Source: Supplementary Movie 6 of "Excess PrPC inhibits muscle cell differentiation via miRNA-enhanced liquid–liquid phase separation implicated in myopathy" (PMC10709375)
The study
The authors study the cellular prion protein (PrPC) in skeletal muscle, using patient muscle sections and the mouse myoblast line C2C12. They test how PrPC level and microRNAs affect PrPC's behaviour in cells, autophagy and differentiation.

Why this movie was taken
It belongs to the photobleaching (FRAP) experiments in living C2C12 cells, and is the condition without added microRNA; Movie 7 is the counterpart with miR-214-3p. Red is mCherry fused to wild-type PrPC. The movie caption calls the construct WT PrPC-mCherry; the matching figure says mCherry-Cry2-WT PrPC (Cry2 is a blue-light-responsive module), so the exact construct is unsure. Methods state laser excitation for 10 s before FRAP. Single panel, one channel, confocal. The small white square is probably the bleached region, though neither caption nor label says so. The printed clock runs from 0 to 2 min 5.7 s; Methods say one image every 5 s, but about 50 distinct images suggest about 2.5 s. Scale bar 2 µm.

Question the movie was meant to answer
How does the red PrPC signal, in and around the targeted spot, behave over about two minutes?

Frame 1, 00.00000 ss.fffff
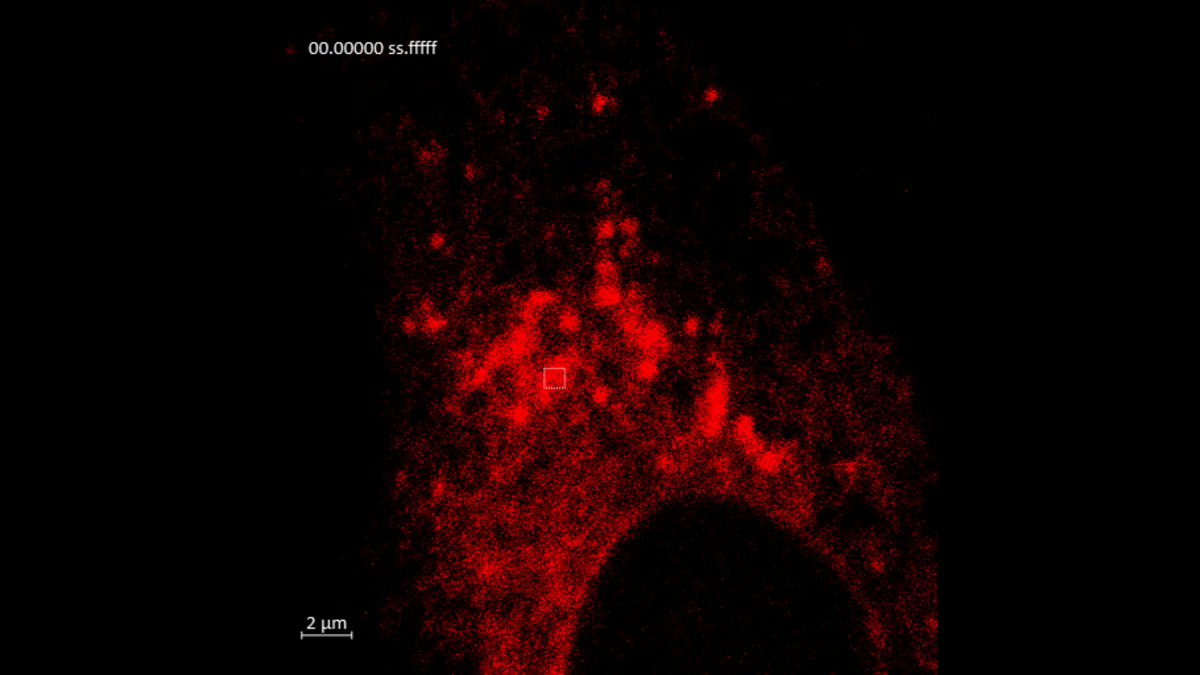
This C2C12 myoblast is expressing mCherry-tagged PrPC, a protein that normally enters the ER, acquires sugars and a GPI lipid anchor, passes through the Golgi to the plasma membrane, and cycles through endosomes. The tagged protein's distribution fits that route: it is nearly absent from the nucleus, spreads diffusely through the perinuclear cytoplasm, probably in ER, and concentrates in an arc of elongated, patchy bodies beside the nucleus that resembles a fragmented Golgi ribbon. Isolated puncta farther toward the cell edge are probably transport vesicles or endosomes. Without organelle markers these identities are guesses, and some bright bodies could instead be PrPC assemblies or condensates, particularly if the construct carries light-responsive Cry2. No continuous plasma-membrane rim stands out in this optical section.

The experiment asks how freely PrPC exchanges. Bleaching destroys mCherry fluorescence without removing the protein, so signal returns only if unbleached molecules move in, by diffusion within connected membrane or cytoplasm, or by vesicle delivery; tightly held protein would leave a lasting dark spot. The probable target, about 0.85 µm wide, lies on a PrPC patch inside the arc that is about as bright as the arc's densest bodies. It shows no dark hole, so the cell appears to be in its pre-bleach state.

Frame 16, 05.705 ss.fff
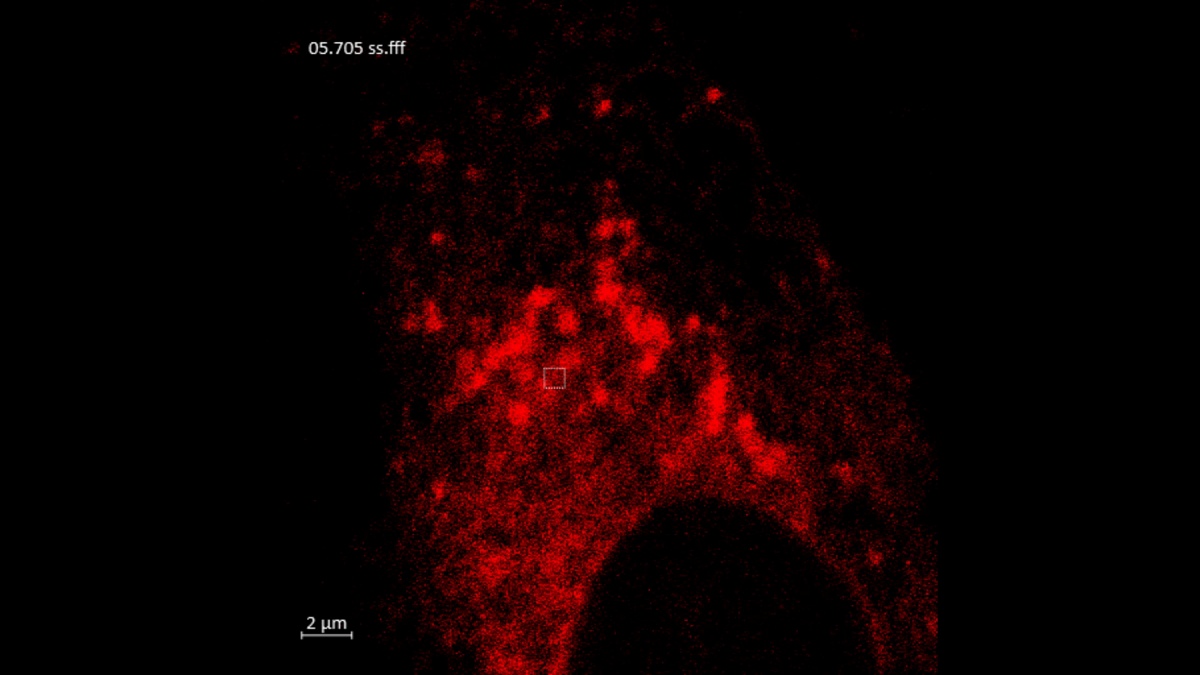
The mCherry tags on PrPC inside the marked square have now been bleached, which supports reading it as the target. The bright patch there is gone at 0.7 s, with its displayed signal roughly halved, while the denser bodies of the arc keep their places. Such abrupt, local loss fits photobleaching better than protein export. Dimming also reaches about 0.9 µm from the square's centre, into the patch's surroundings and the flanks of nearby bodies. Either the laser spot spread beyond its target, or mobile PrPC passed through the beam and carried bleached tags outward.

The square never turns black. A diffuse signal remains, which could reflect incomplete bleaching, light from above and below the focal plane, or fast mixing of mobile PrPC before the first image. By 5.7 s the square has regained about a fifth of what it lost, and signal has also risen just outside it where bleaching had spread. Unbleached PrPC is therefore probably already entering, though this first rise is not far above image-to-image noise and no compact patch has re-formed. A small body just beside the square looks clearer again, but partial recovery there cannot be separated from slight movement or focus change.

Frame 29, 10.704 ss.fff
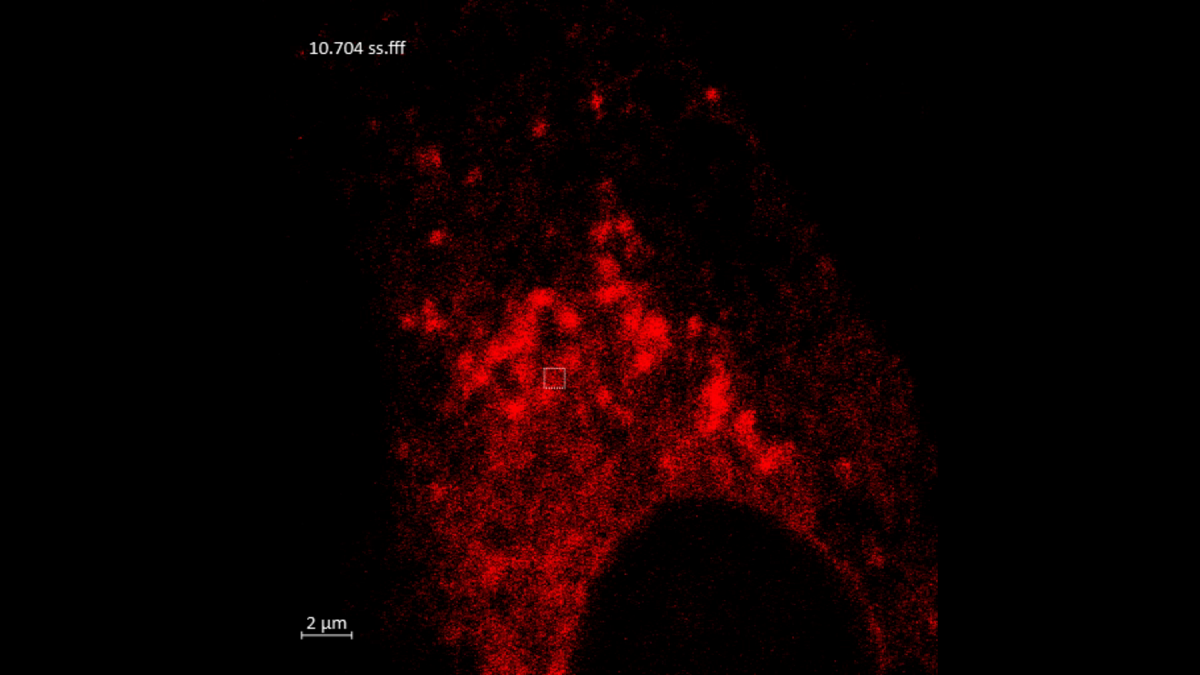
Ten seconds into the record, PrPC signal in the bleached spot is still rising and has regained rather more than a quarter of what was lost. The square is slightly brighter than its surroundings again but has no compact core, and a slightly brighter patch lies along its nuclear side. Diffusion of free PrPC through continuous membrane should fill a spot under 1 µm wide within seconds. The partial return therefore suggests that entry is restricted, by passage between discrete compartments or by binding within an assembly, though bleaching beyond the square would also slow it.

The surrounding PrPC compartments are not frozen. The arc persists, but its bodies change outline: one stretch toward the cell edge now looks more clearly divided into two lobes, and the body beside the target looks less compact. Two peripheral puncta appear to have shifted about 0.3-0.6 µm, while others barely moved and the nuclear edge stayed put. That uneven motion argues against whole-cell drift and suits vesicles jostling or moving in short steps, but a single 5 s step cannot establish directed transport.

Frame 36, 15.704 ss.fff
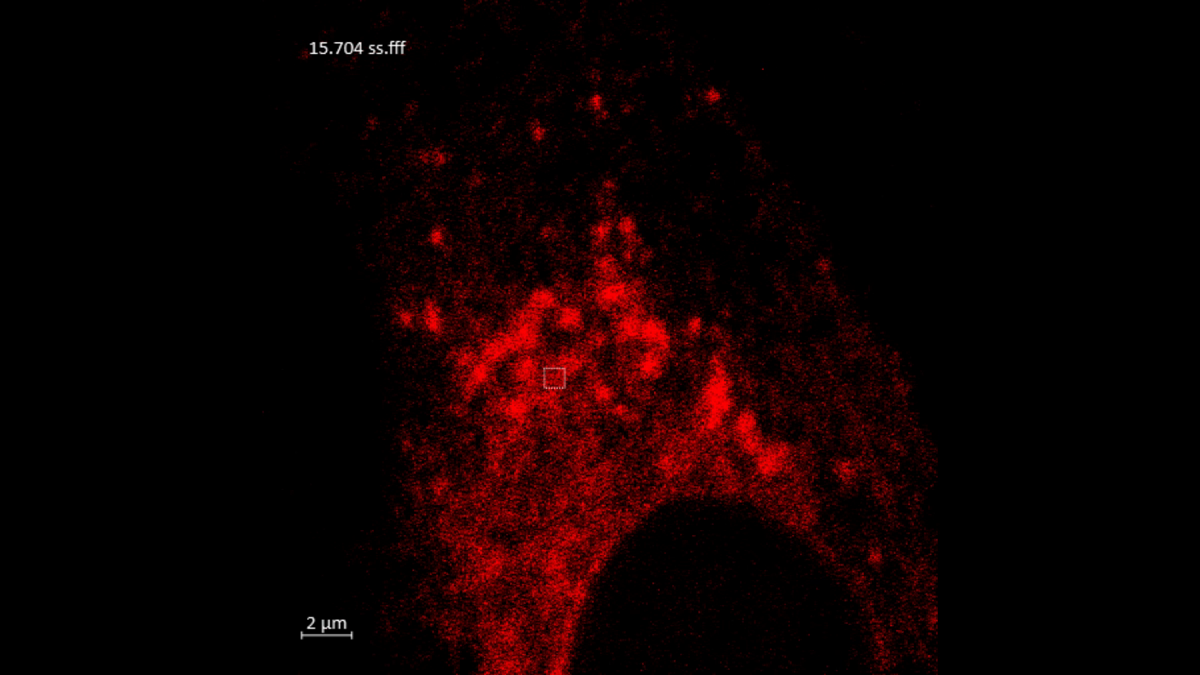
PrPC has continued to return to the bleached square, which holds about a third of its lost signal by 15.7 s. The rise has now continued through three images, so it is more than a single noisy step, but the signal stays grainy and has no compact patch. The nearest bodies on two sides look a little clearer, one of them reaching toward a corner of the square. That would fit unbleached PrPC re-entering neighbouring membranes too, but their change is small enough to be noise or a slight focus shift.

The unbleached arc is remodelling meanwhile. Its left arm now reads as a narrower, more continuous ribbon, while a dense body on the opposite arm has opened into a hook. Such bending is expected of flexible membrane compartments such as Golgi elements or endosomes, and less so of rigid aggregates, though tilting through the optical section could mimic it. Some peripheral puncta faded while others held position, probably vesicles leaving the focal plane.

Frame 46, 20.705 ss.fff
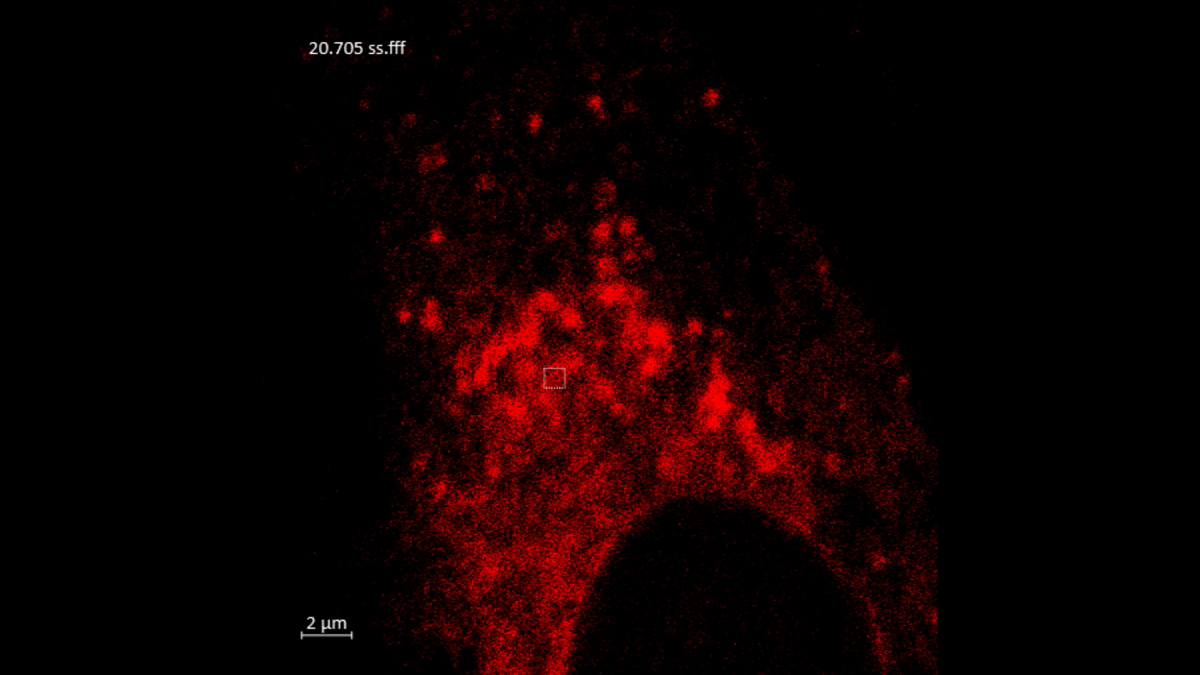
PrPC recovery in the bleached square has paused at about 30% of the loss by 20.7 s, a little below the previous image and within image-to-image noise. The signal stays brighter than just after bleaching but has no compact patch. The neighbouring body that looked clearer at 15.7 s is fainter again, so it is not an evident source. Slow exchange between separate compartments, or binding within an assembly, could both explain why the return is partial.

The arc's compartments keep reshaping. A rounded body near the target now appears joined to the end of the left ribbon, while the hook on the opposite arm has become two lobes. This could be membrane bridging and narrowing, as Golgi elements and endosomes do, but parts moving through the focal plane would look similar, so neither fusion nor fission is shown. One peripheral punctum moved about 0.4 µm toward the cell edge while nearby ones barely moved, consistent with an individual vesicle making a short step.

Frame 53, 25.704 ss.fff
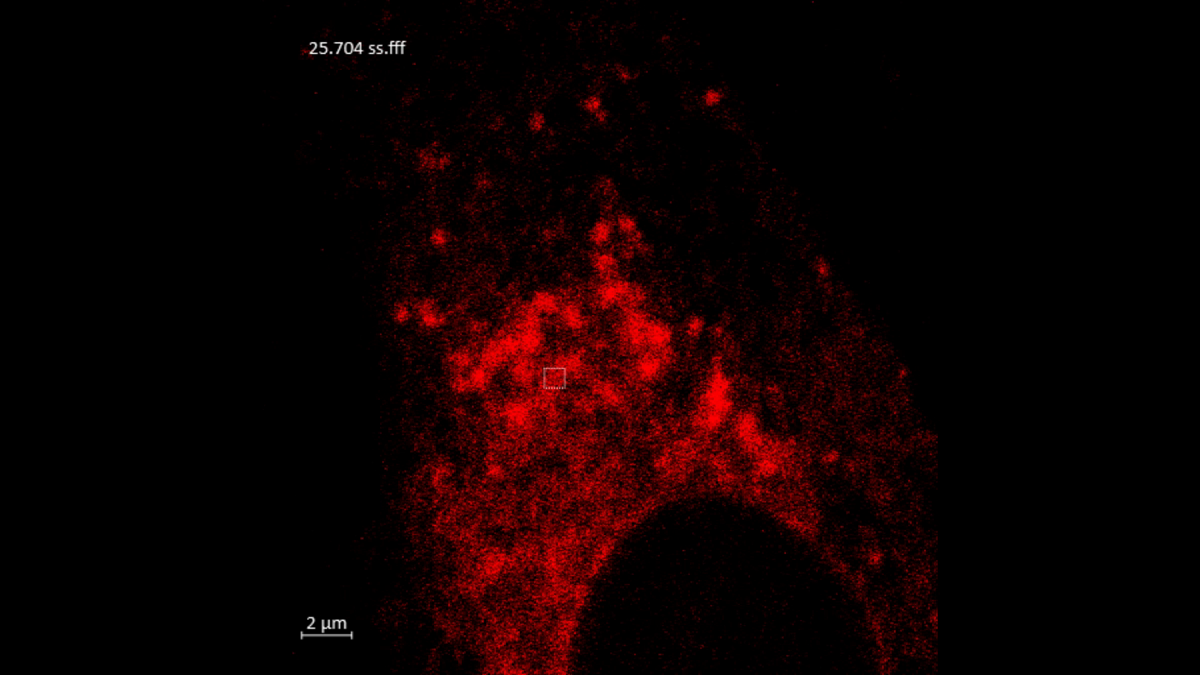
PrPC has now regained nearly half of the signal lost from the bleached square, about 25 s after bleaching. The signal there is clearly above its immediate post-bleach level and brighter than the surroundings, although it is still grainy and no compact patch has re-formed. Unbleached PrPC is therefore reaching the spot, by exchange or by the arrival of PrPC-bearing membrane, more slowly than free diffusion across so small a distance would need.

The left ribbon has broadened and become patchier, its end splaying into a knobby cluster, while the two lobes on the opposite arm look more closely joined. The ribbon's earlier narrowing was therefore not a lasting trend, and reversible flexing or tilting through the focal plane explains it better than progressive fusion or fission. Most peripheral puncta stayed within a few tenths of a micrometre of their places, perhaps tethered or briefly paused vesicles. One faint punctum appeared near the cell edge and another faded, probably by crossing the optical section.

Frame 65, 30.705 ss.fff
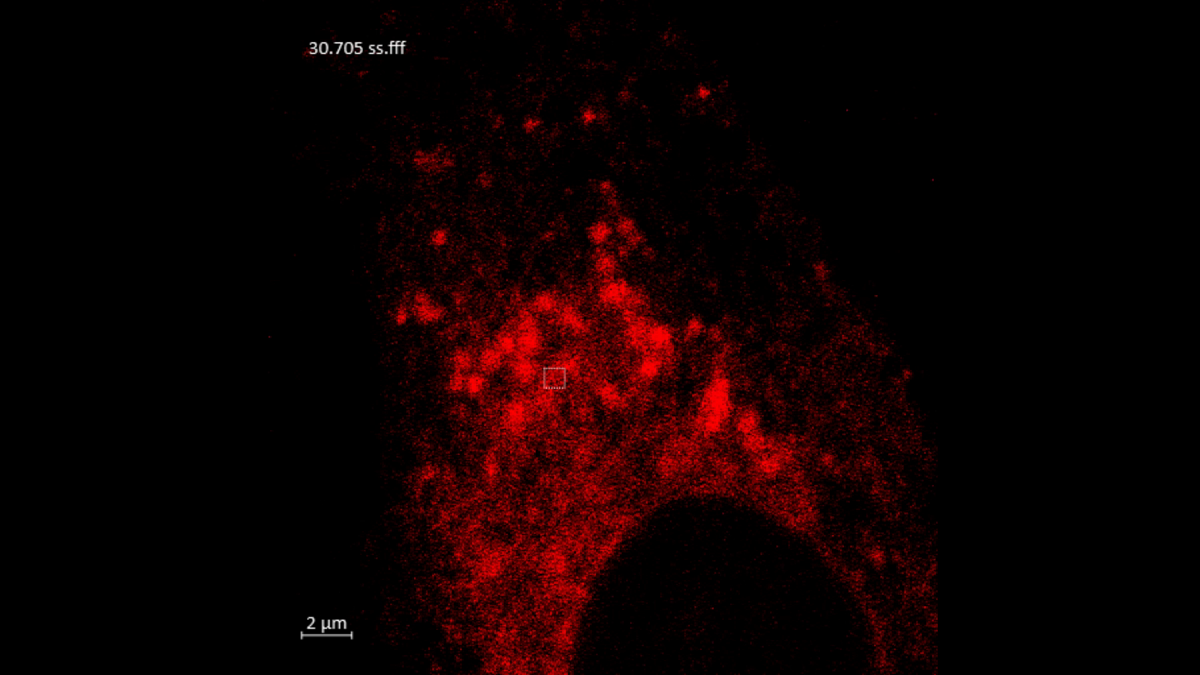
PrPC signal in the bleached square stands at about 40% of the loss some 30 s after bleaching, slightly below the previous image but well above its post-bleach low. It remains grainy, without a compact patch, while small bodies on two sides of it, one toward the left ribbon and one toward the opposite arm, look more compact. Because these neighbours have brightened and faded before, their sharpening does not identify the source of the returning protein.

The left ribbon now resolves into a string of separate beads, which suggests that its earlier continuity was at least partly closely packed compartments blurring together. Clustered endosomes or fragmented Golgi elements would both fit. True fission remains possible, but a small focus change could also sharpen them.

Toward the cell edge, a few puncta shifted about 0.2-0.5 µm in differing directions while another stayed put, so vesicles are probably being jostled individually or making short steps. The tall body nearest the nucleus stayed bright and in place.

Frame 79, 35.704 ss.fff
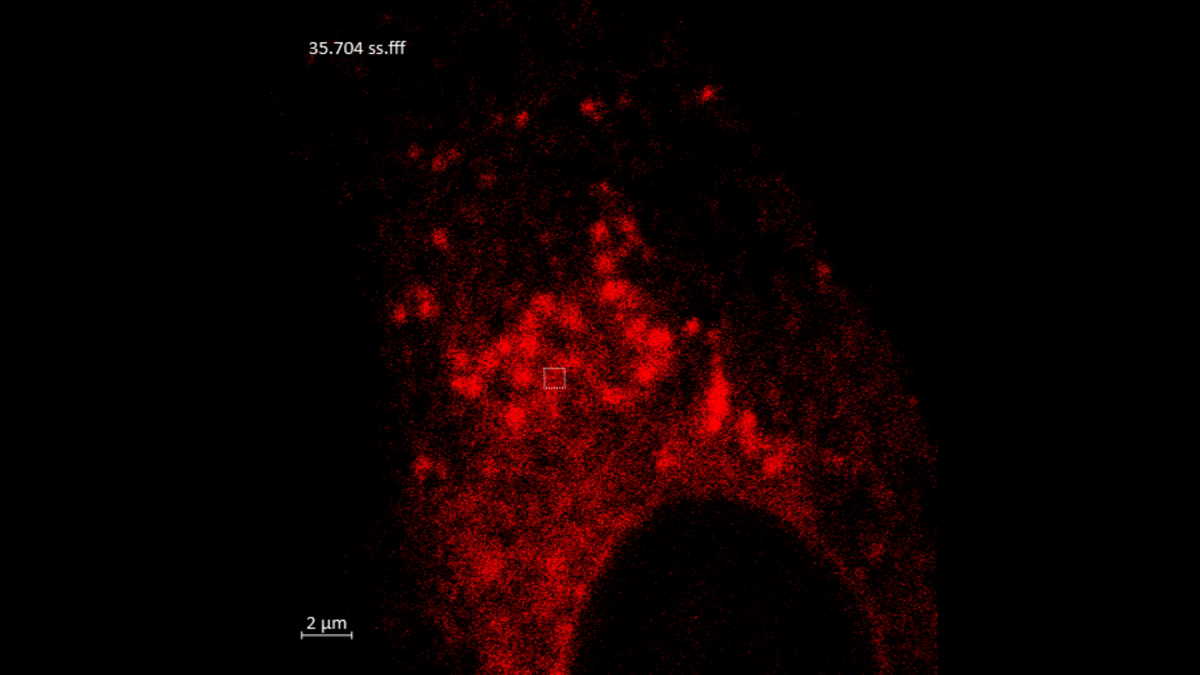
PrPC signal in the bleached square is little changed, at a bit over a third of the loss about 35 s after bleaching, and remains diffuse and grainy. After the early partial return, recovery has slowed. The compact bodies on either side persist without visibly spreading into it, so these neighbours are not an obvious route for refilling.

The left arm is still a string of beads, which favours clustered, separate compartments over one continuous ribbon, although two beads at its outer end now touch. Toward the cell edge, an elongated body has resolved into two or three small puncta. It may have been several vesicles lying close together that have now moved apart; fission of one endosome is possible, but no narrowing neck is visible. Two other puncta shifted about 0.3-0.5 µm in different directions while one nearby stayed put, again suggesting individual vesicle motion. Near the nucleus, a hazy patch has given way to a compact punctum, probably a compartment coming into focus, though local gathering of PrPC cannot be excluded.

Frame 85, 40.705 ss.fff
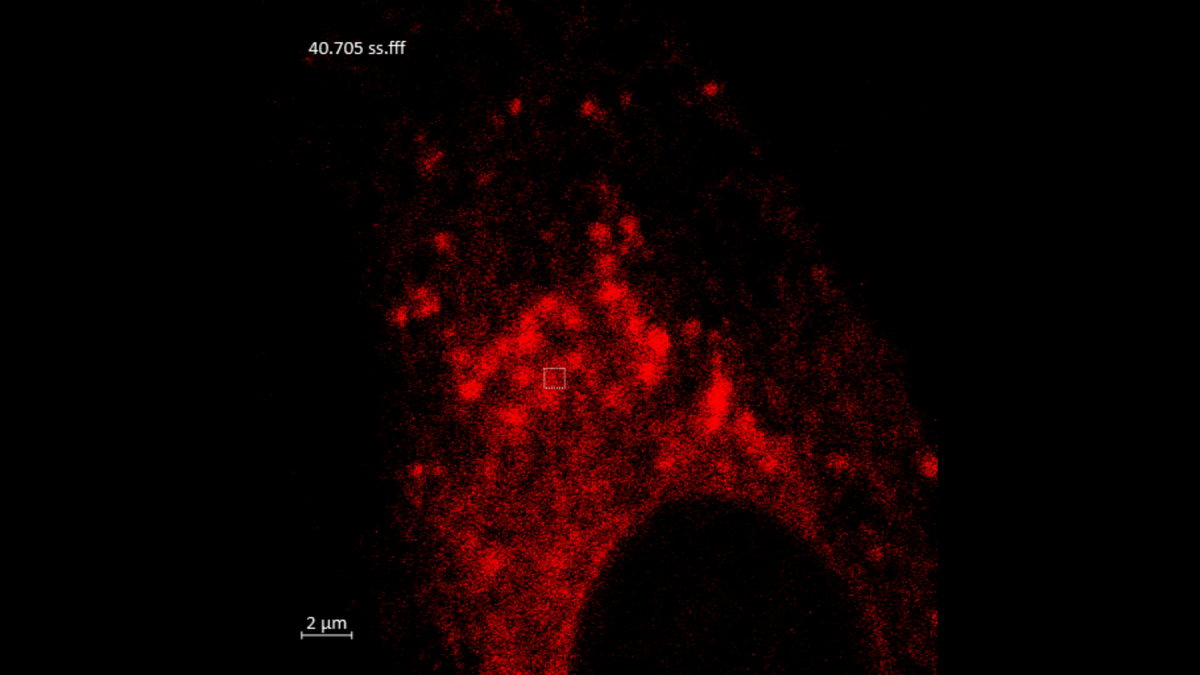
PrPC in the bleached square stays at roughly 40% of the loss 40 s after bleaching, neither falling back nor gathering into a compact patch. The neighbour toward the left arm has dimmed, while a small body just outside the square, toward the cell edge, has become more compact. With one fading as another sharpens and the square unchanged, these shifts look like compartments moving or refocusing, not a source feeding the target.

The left arm's beads have blurred back into a band, and the two touching beads at its outer end now read as one compact body. The opposite arm forms a more continuous strip, and its inward-curving end has faded. This reversal again fits clustered compartments that shift and overlap; fusion is not demonstrated.

The compact punctum near the nucleus has become hazy again, which weakens the idea that PrPC gathered there. One peripheral punctum stepped about 0.5 µm toward the cell edge while its neighbour stayed put. Farther round the cell, a bright punctum has appeared at the field's border, probably a vesicle or endosome entering the field or focal plane.

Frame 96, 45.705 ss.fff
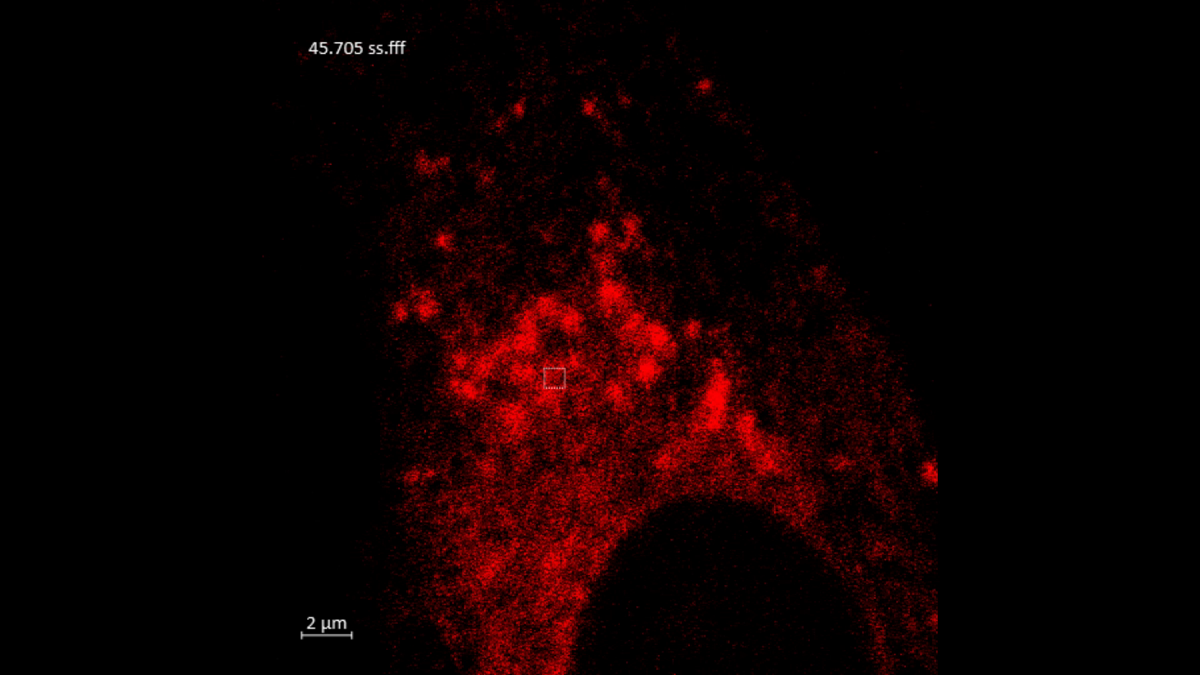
PrPC signal in the bleached square is about a third of the way back 45 s after bleaching, and has hovered between 30% and 50% since about 15 s. A quick partial return followed by this slow phase would fit a mobile pool plus protein that is replaced slowly, held either in discrete compartments or in an assembly. The small body just outside the square, which sharpened at 40.7 s, has faded again without brightening the target.

On the opposite arm, the continuous strip has separated into two rounded bodies, and a compact body is visible again at its inward-curving end. The dense body at the left arm's outer end has become dimmer and more divided. These reversals suggest neighbouring Golgi or endosomal compartments shifting against one another or through the focal plane; they do not establish fission.

Near the cell edge, one punctum moved about 0.3-0.4 µm while a nearby one barely moved, and the punctum at the field's border shifted about 0.3 µm in a different direction. Individual vesicles are still moving locally, with no common drift.

